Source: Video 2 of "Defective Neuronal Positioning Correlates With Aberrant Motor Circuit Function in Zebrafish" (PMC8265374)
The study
The authors ask whether the position of facial branchiomotor neurons, hindbrain motor neurons that innervate jaw and gill muscles, matters for circuit function. They use a jaw movement assay, comparing ages in wildtype larvae and, separately, wildtype siblings with a neuronal migration mutant.

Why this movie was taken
It belongs to the wildtype age series (3, 5, 7 and 9 dpf; dpf = days post fertilization). It is a single-panel lateral view of one live larva, labelled 5 dpf, probably Tg(isl1:GFP). The trunk was held in agarose with the head free to move. Imaging is brightfield (stereomicroscope, 90×), so no fluorescent marker is visible. Caption: 18 frames per second, 600 frames, speeded up 1.65×; the methods say 1 min was recorded, so real timing is uncertain. Many frames in the file are repeats. No clock or scale bar is visible in the frames supplied.

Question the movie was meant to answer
Does the lower jaw move at this age and, if so, how often, how far and in what temporal pattern?

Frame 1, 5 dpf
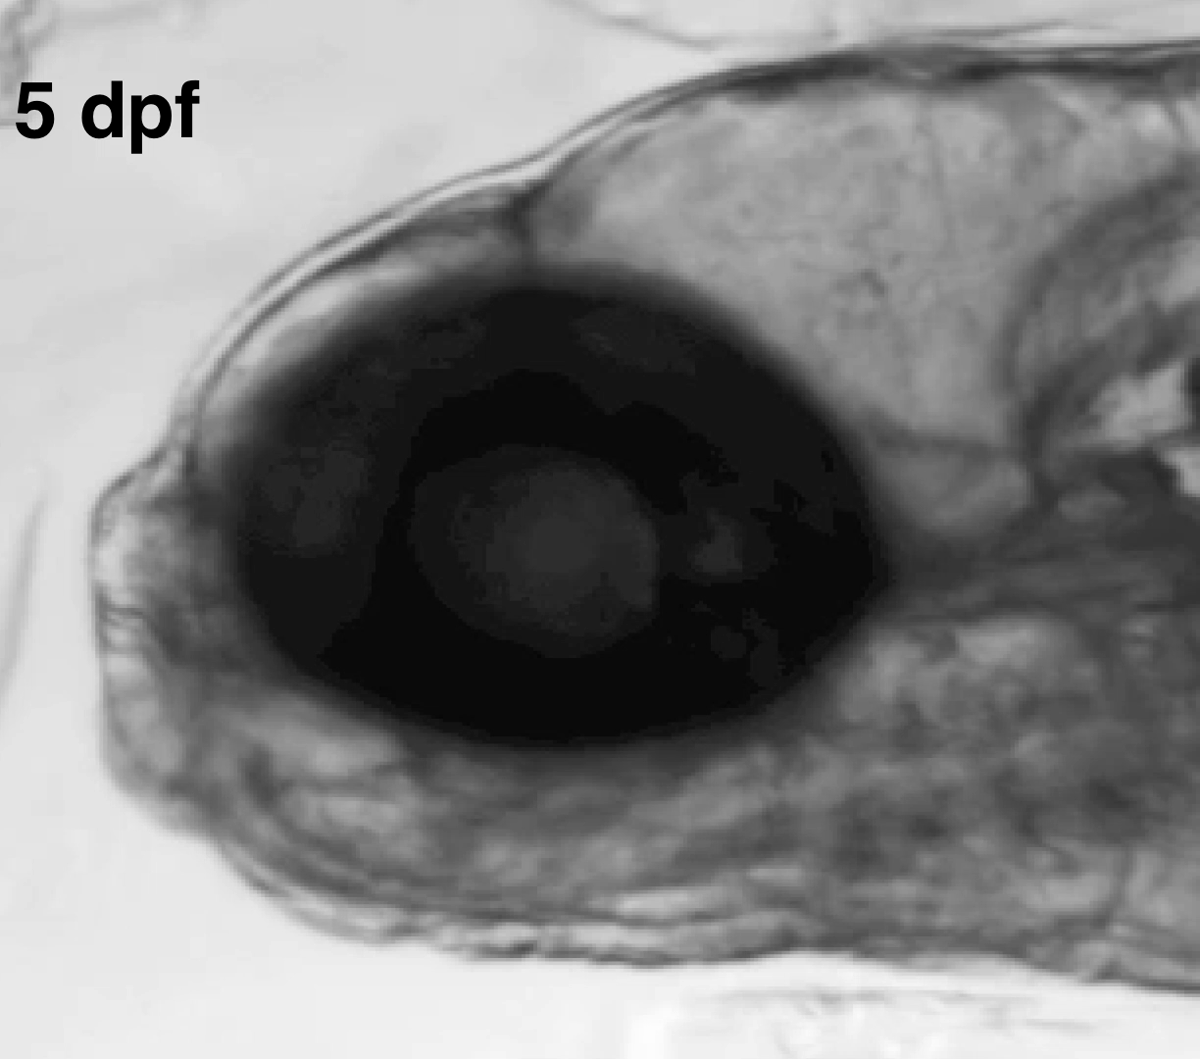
The lower jaw of this larva is a lever of cartilage worked by opposing muscles under hindbrain control. In zebrafish, trigeminal motor neurons drive the adductor mandibulae, which closes the mouth, and the intermandibularis muscles under the chin. Facial branchiomotor neurons drive hyoid-arch muscles, including the interhyoideus and hyohyoideus. The interhyoideus joins the posterior intermandibularis, and together they raise the hyoid and help lower the mandible (PMC2270811), so opening the mouth depends partly on facial output. Repeated gape draws water over the gills and, from about this age, supports prey capture.

The recording asks how far this circuit has matured at 5 dpf, using jaw displacement as the readout of motor output. The neurons themselves are not visible in brightfield, so their firing can only be inferred.

The mouth is now closed or nearly so: the lower jaw tip sits against the upper jaw at the snout, with only a narrow crease between them and no clear gape. Beneath the eye, curved, layered tissue runs back along the mouth floor, probably jaw and hyoid cartilages with their muscles. The chin and mouth floor are blurred, with a doubled outline behind the chin, while the brain is sharp, so the larva is probably already moving its jaw here rather than resting.

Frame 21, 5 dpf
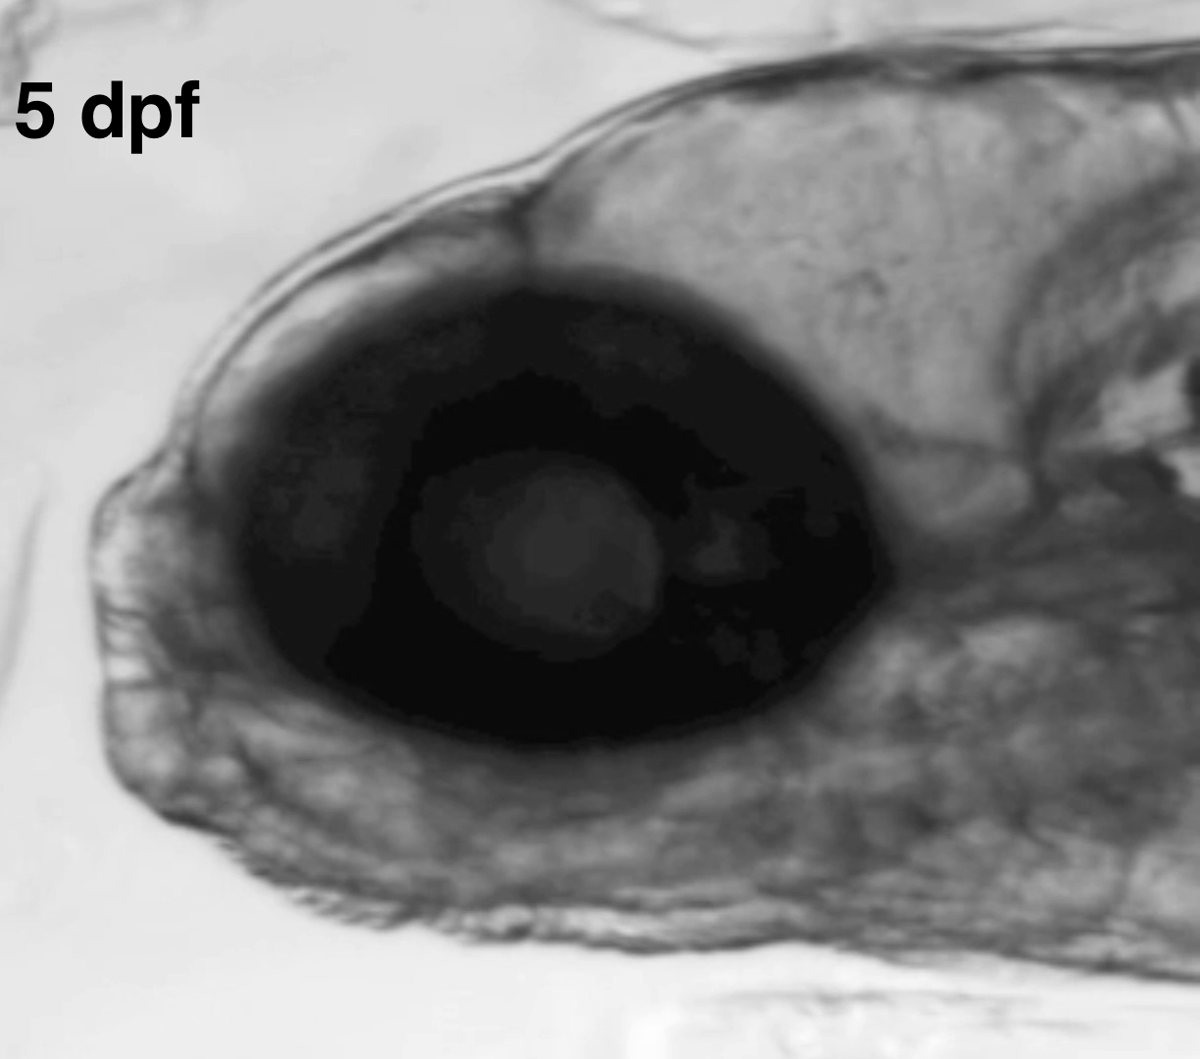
The mouth floor lifts and the chin draws back with it, so the larva ends the movement it was making at the start. In one quick step the underside rises toward the eye by about 2% of the eye's height, its smooth skin crumples into fine folds, and the blurred lower jaw sharpens as its tip moves up and back by a similar amount. The lips stay together. The head tips down very slightly, far too little to account for the floor's rise, which is in the opposite direction.

In fish generally, the interhyoideus and posterior intermandibularis raise the hyoid when the mouth is held shut, and the sternohyoideus lowers it. Contraction of the first group, partly under facial motor control, with adductor mandibulae closing the jaw, would fit; sternohyoideus relaxation with elastic recoil would look the same.

At the end the jaw tip edges forward and down again while the floor stays raised. The chin and the hyoid can therefore move separately, as expected if the protractor muscles pull the jaw down onto a raised hyoid. These are shallow movements without a gape, and they do not yet show a rhythm.

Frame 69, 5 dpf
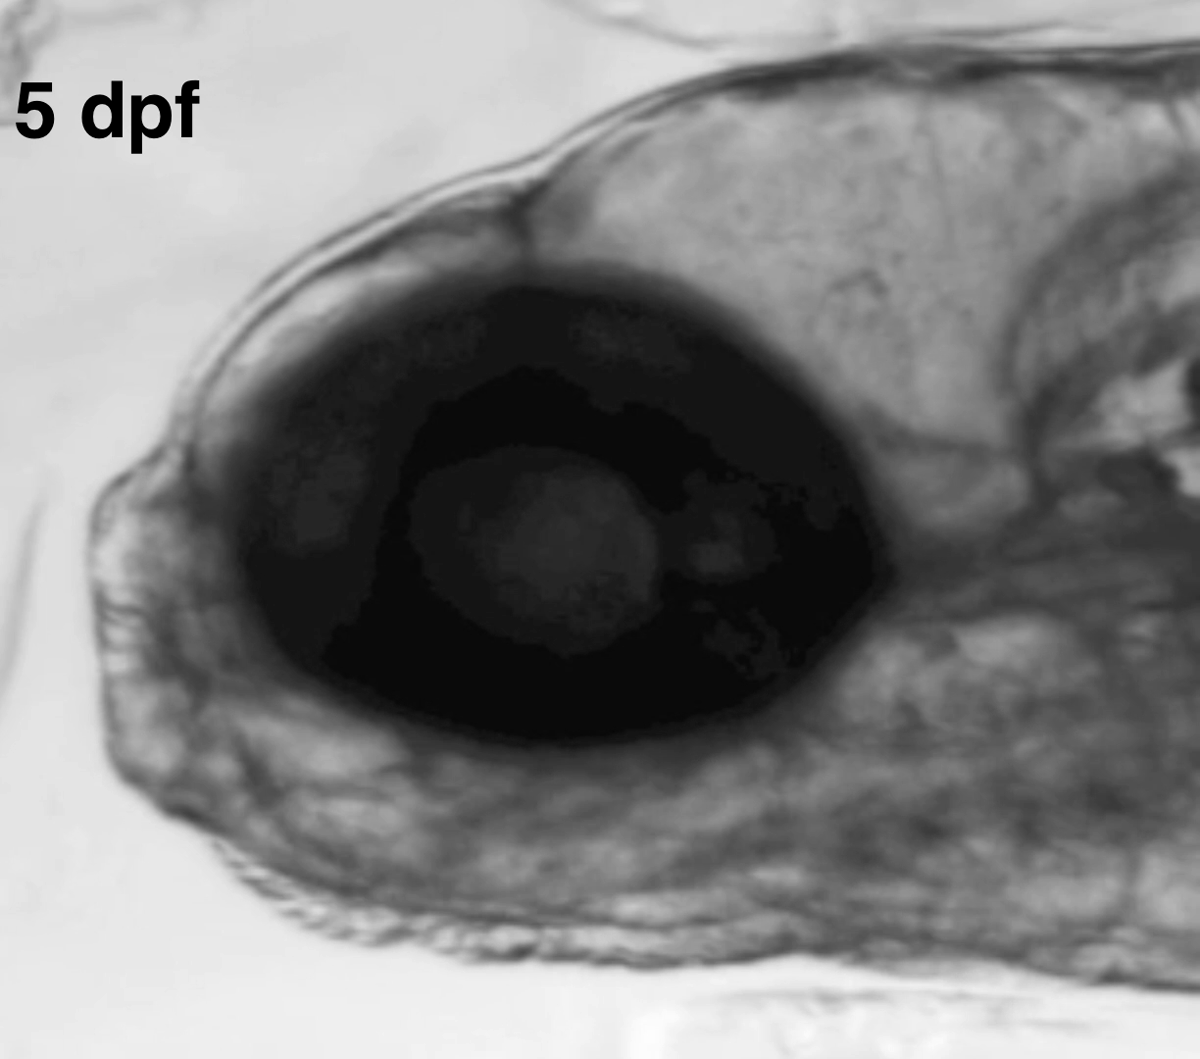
The larva draws its jaw tip back early, holds the mouth floor raised for most of this interval, then lowers the floor slightly with the jaws shut. The folded ventral skin barely shifts during the hold. Midway the chin and floor blur together while the brain stays sharp, then recover, so the larva probably makes one brief, weak twitch there.

At the end the floor steps down behind the chin by about 2% of the eye's height and less under the gill region, and the layered tissue beneath the eye rearranges with it, so deeper jaw or hyoid structures moved and not skin alone. The skin stays wrinkled. The forehead and snout rise slightly in the same step while the back of the head hardly moves, so the head tips up as the floor falls.

Sternohyoideus pull on the hyoid, with slight head lifting by epaxial muscles, would fit; the sternohyoideus is a hypobranchial muscle supplied from the hindbrain-spinal cord border, not by facial motor neurons. Relaxation of the interhyoideus and its partners could lower the floor too. There is still no clear gape and no regular rhythm.

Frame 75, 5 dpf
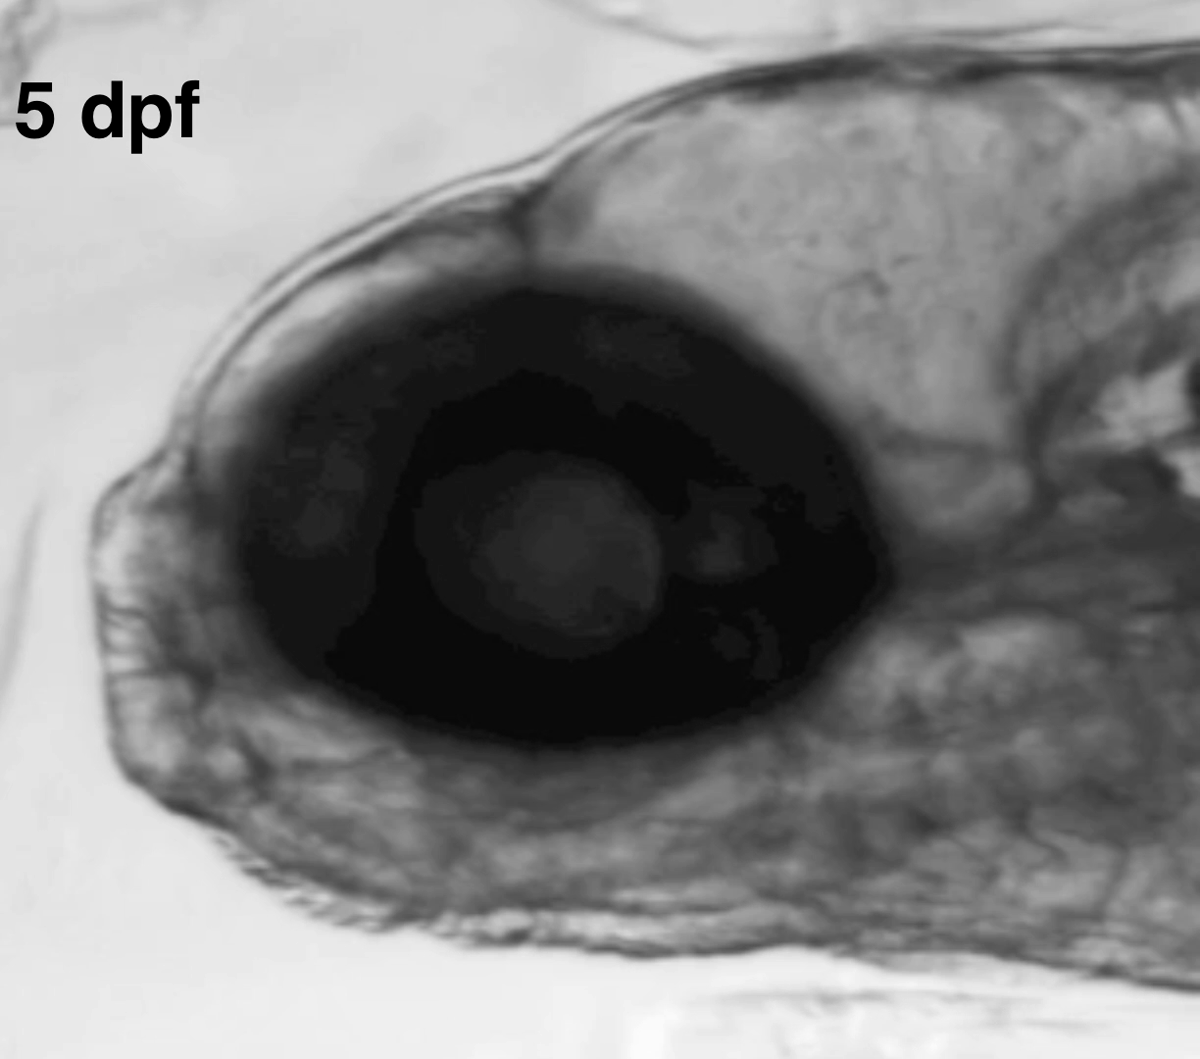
The hyoid apparatus probably lifts again, reversing the small drop just before it, while the jaws stay shut. The mouth floor rises in one quick step, most clearly behind the chin, and the layered tissue beneath the eye and in the gill region shifts with it. The jaw tip moves back and up slightly, and the skin remains folded, as expected over a shortened floor.

The forehead, snout and eye all sink slightly while the back of the head stays put, so the head tips down as the floor rises. The tilt is much smaller than the floor's movement and in the opposite direction, so it does not create the lift; it does account for the eye's shift.

Renewed interhyoideus and posterior intermandibularis contraction would fit, as would sternohyoideus relaxation with recoil, and relaxing epaxial muscles would let the head settle. The drop and return make the floor look actively adjusted rather than simply settling, but one small reversal does not establish a rhythm, and there is still no clear gape.

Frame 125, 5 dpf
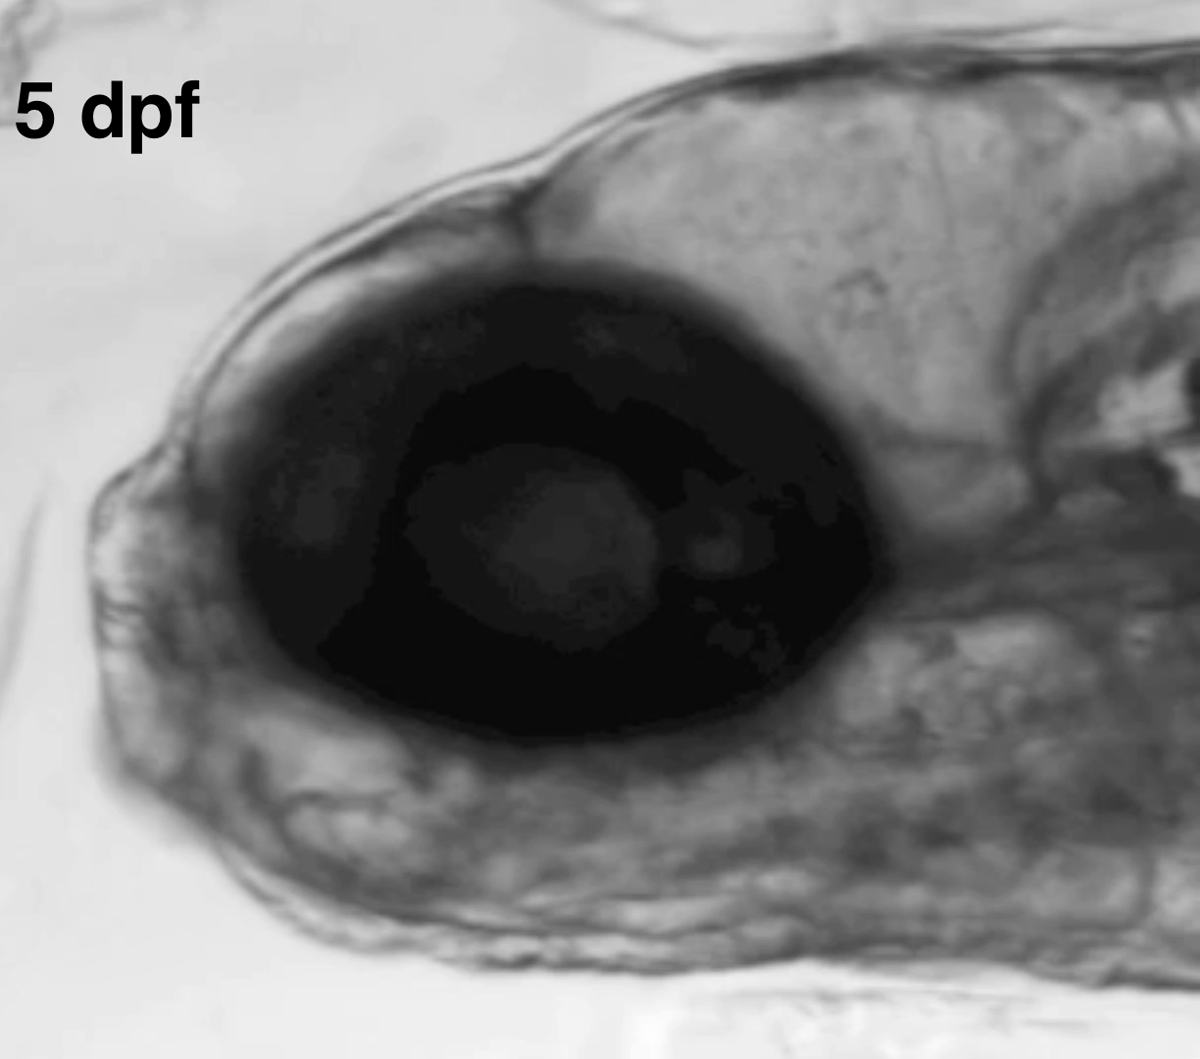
The larva makes two different strokes after a raised hold: it pushes the chin out and back, then lowers the whole mouth floor. First the lower jaw tip bulges forward and down by about 5% of the eye's height, a notch forms between the lips, and the jaw and floor blur while the brain stays sharp. The folded skin and chin then return to their earlier place. This is the first distinct jaw-tip stroke, a possible shallow opening, although no open gap can be resolved. The protractor muscles, partly facial, could pull the jaw down while the adductor mandibulae relaxes.

Then the floor sinks away from the eye in one step, by about 4% of the eye's height; the skin under the chin loses its folds and the tissue below the front of the eye rearranges. The jaw tip is lower and blurred again, so it takes part. Sternohyoideus pull, release of the interhyoideus and posterior intermandibularis, or both could drive this.

The forehead, snout and eye rise together as the floor falls, more than the back of the head, so the head tips up slightly with the stroke. Head lifting with hyoid depression is a usual pairing in fish mouth expansion. Two strokes of different form do not establish a rhythm.

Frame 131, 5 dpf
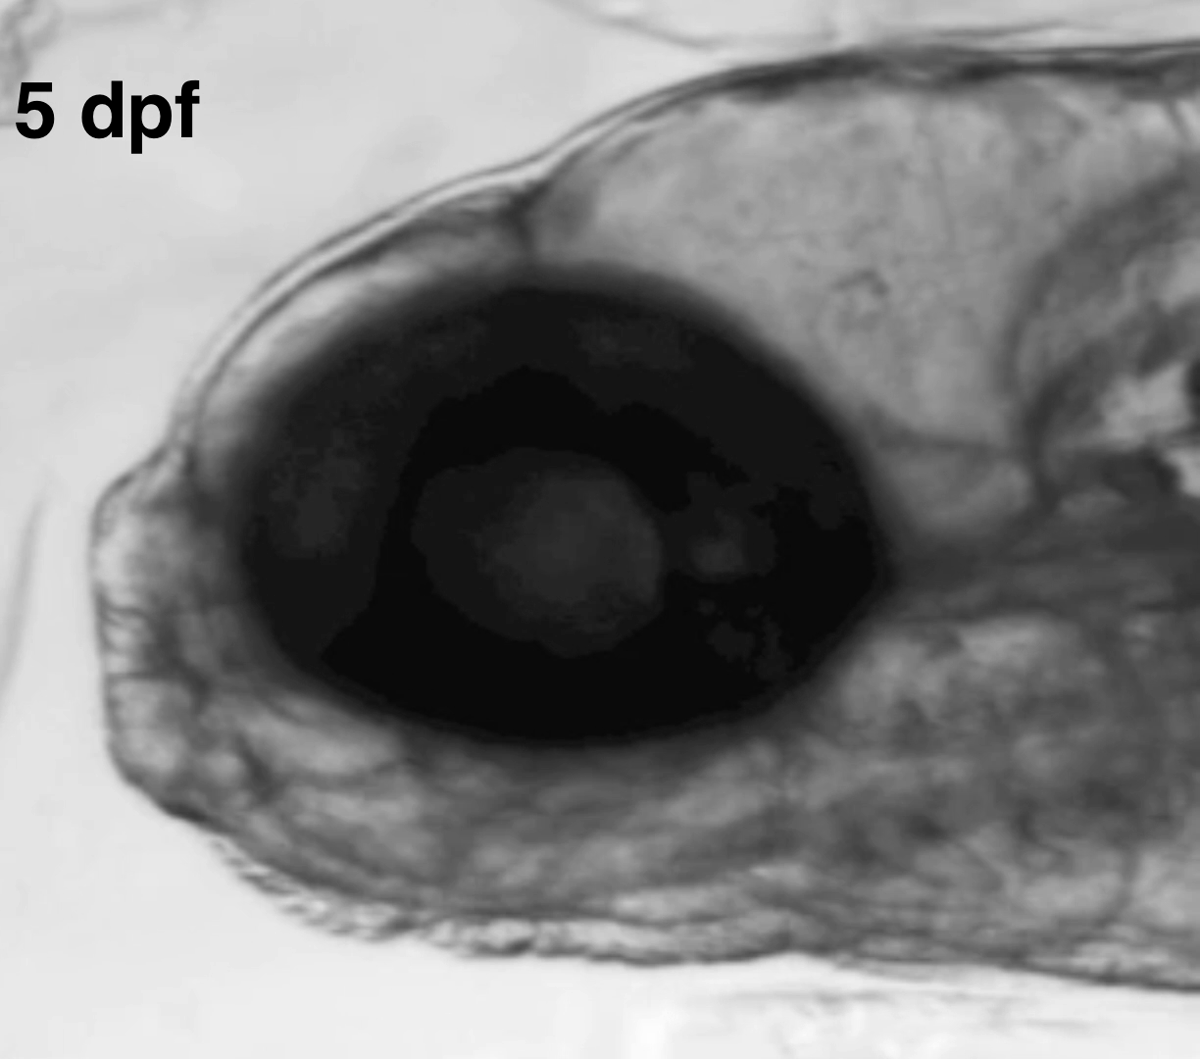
The hyoid apparatus rises again, probably squeezing the mouth cavity it had just expanded, and the lower jaw closes with it. The mouth floor lifts toward the eye in one abrupt step, fine folds return to the skin from chin to hyoid region, and the tissue beneath the front of the eye rearranges. The chin sharpens as its tip draws back and up, so its earlier blur did mark a moving jaw. Renewed interhyoideus and posterior intermandibularis contraction with adductor mandibulae closure fits best, although sternohyoideus release with recoil could add to it.

This completes a drop-and-return stroke that resembles a shallow buccal pump, but no water flow is visible and the lips still show no clear gape. The floor has not yet come all the way back to its earlier raised level.

The forehead, snout and eye sink together while the back of the head hardly moves. The head therefore tips down as the floor rises, and the eye is carried with it rather than moving by itself. The recording catches each posture only once, which prevents reliable timing, so rhythm remains unproven.

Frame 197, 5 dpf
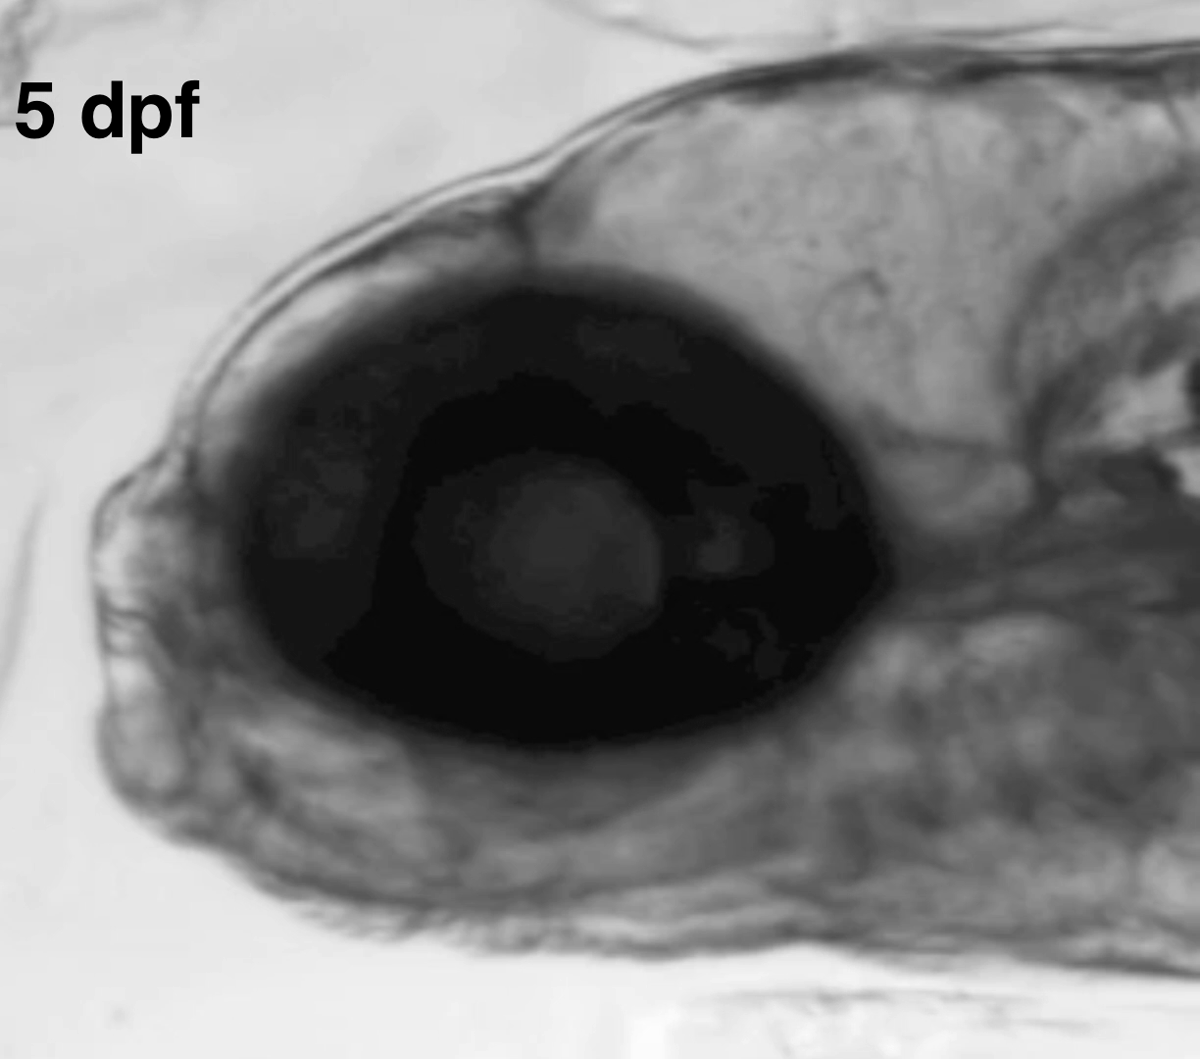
The larva works its jaw and mouth floor several times in this interval and ends with a clear push of the chin. Soon after the start the floor lifts and its skin loses its folds for a moment; then the floor drops by about 2% of the eye's height with a slight upward tip of the head, and returns. Later the chin blurs as its tip moves forward and down, and returns. Quieter spells with folded skin separate these events.

At the end the chin bulges forward and down by about 6% of the eye's height, its profile becomes rounder, and a notch forms between the lips. This closely matches the earlier chin stroke. No open gap can be seen, so I would call it a possible start of opening, not a gape. The tissue just behind the chin goes down with the jaw, while the gill-region underside rises only slightly.

The protractor muscles, interhyoideus plus posterior intermandibularis, could pull the jaw down while the adductor mandibulae relaxes; pressure from a squeezed mouth cavity pushing the lip outward is an alternative. The jaw and gill tissues blur while the brain stays sharp, so they are moving or locally out of focus, and the fainter folds do not show that the floor has relaxed.

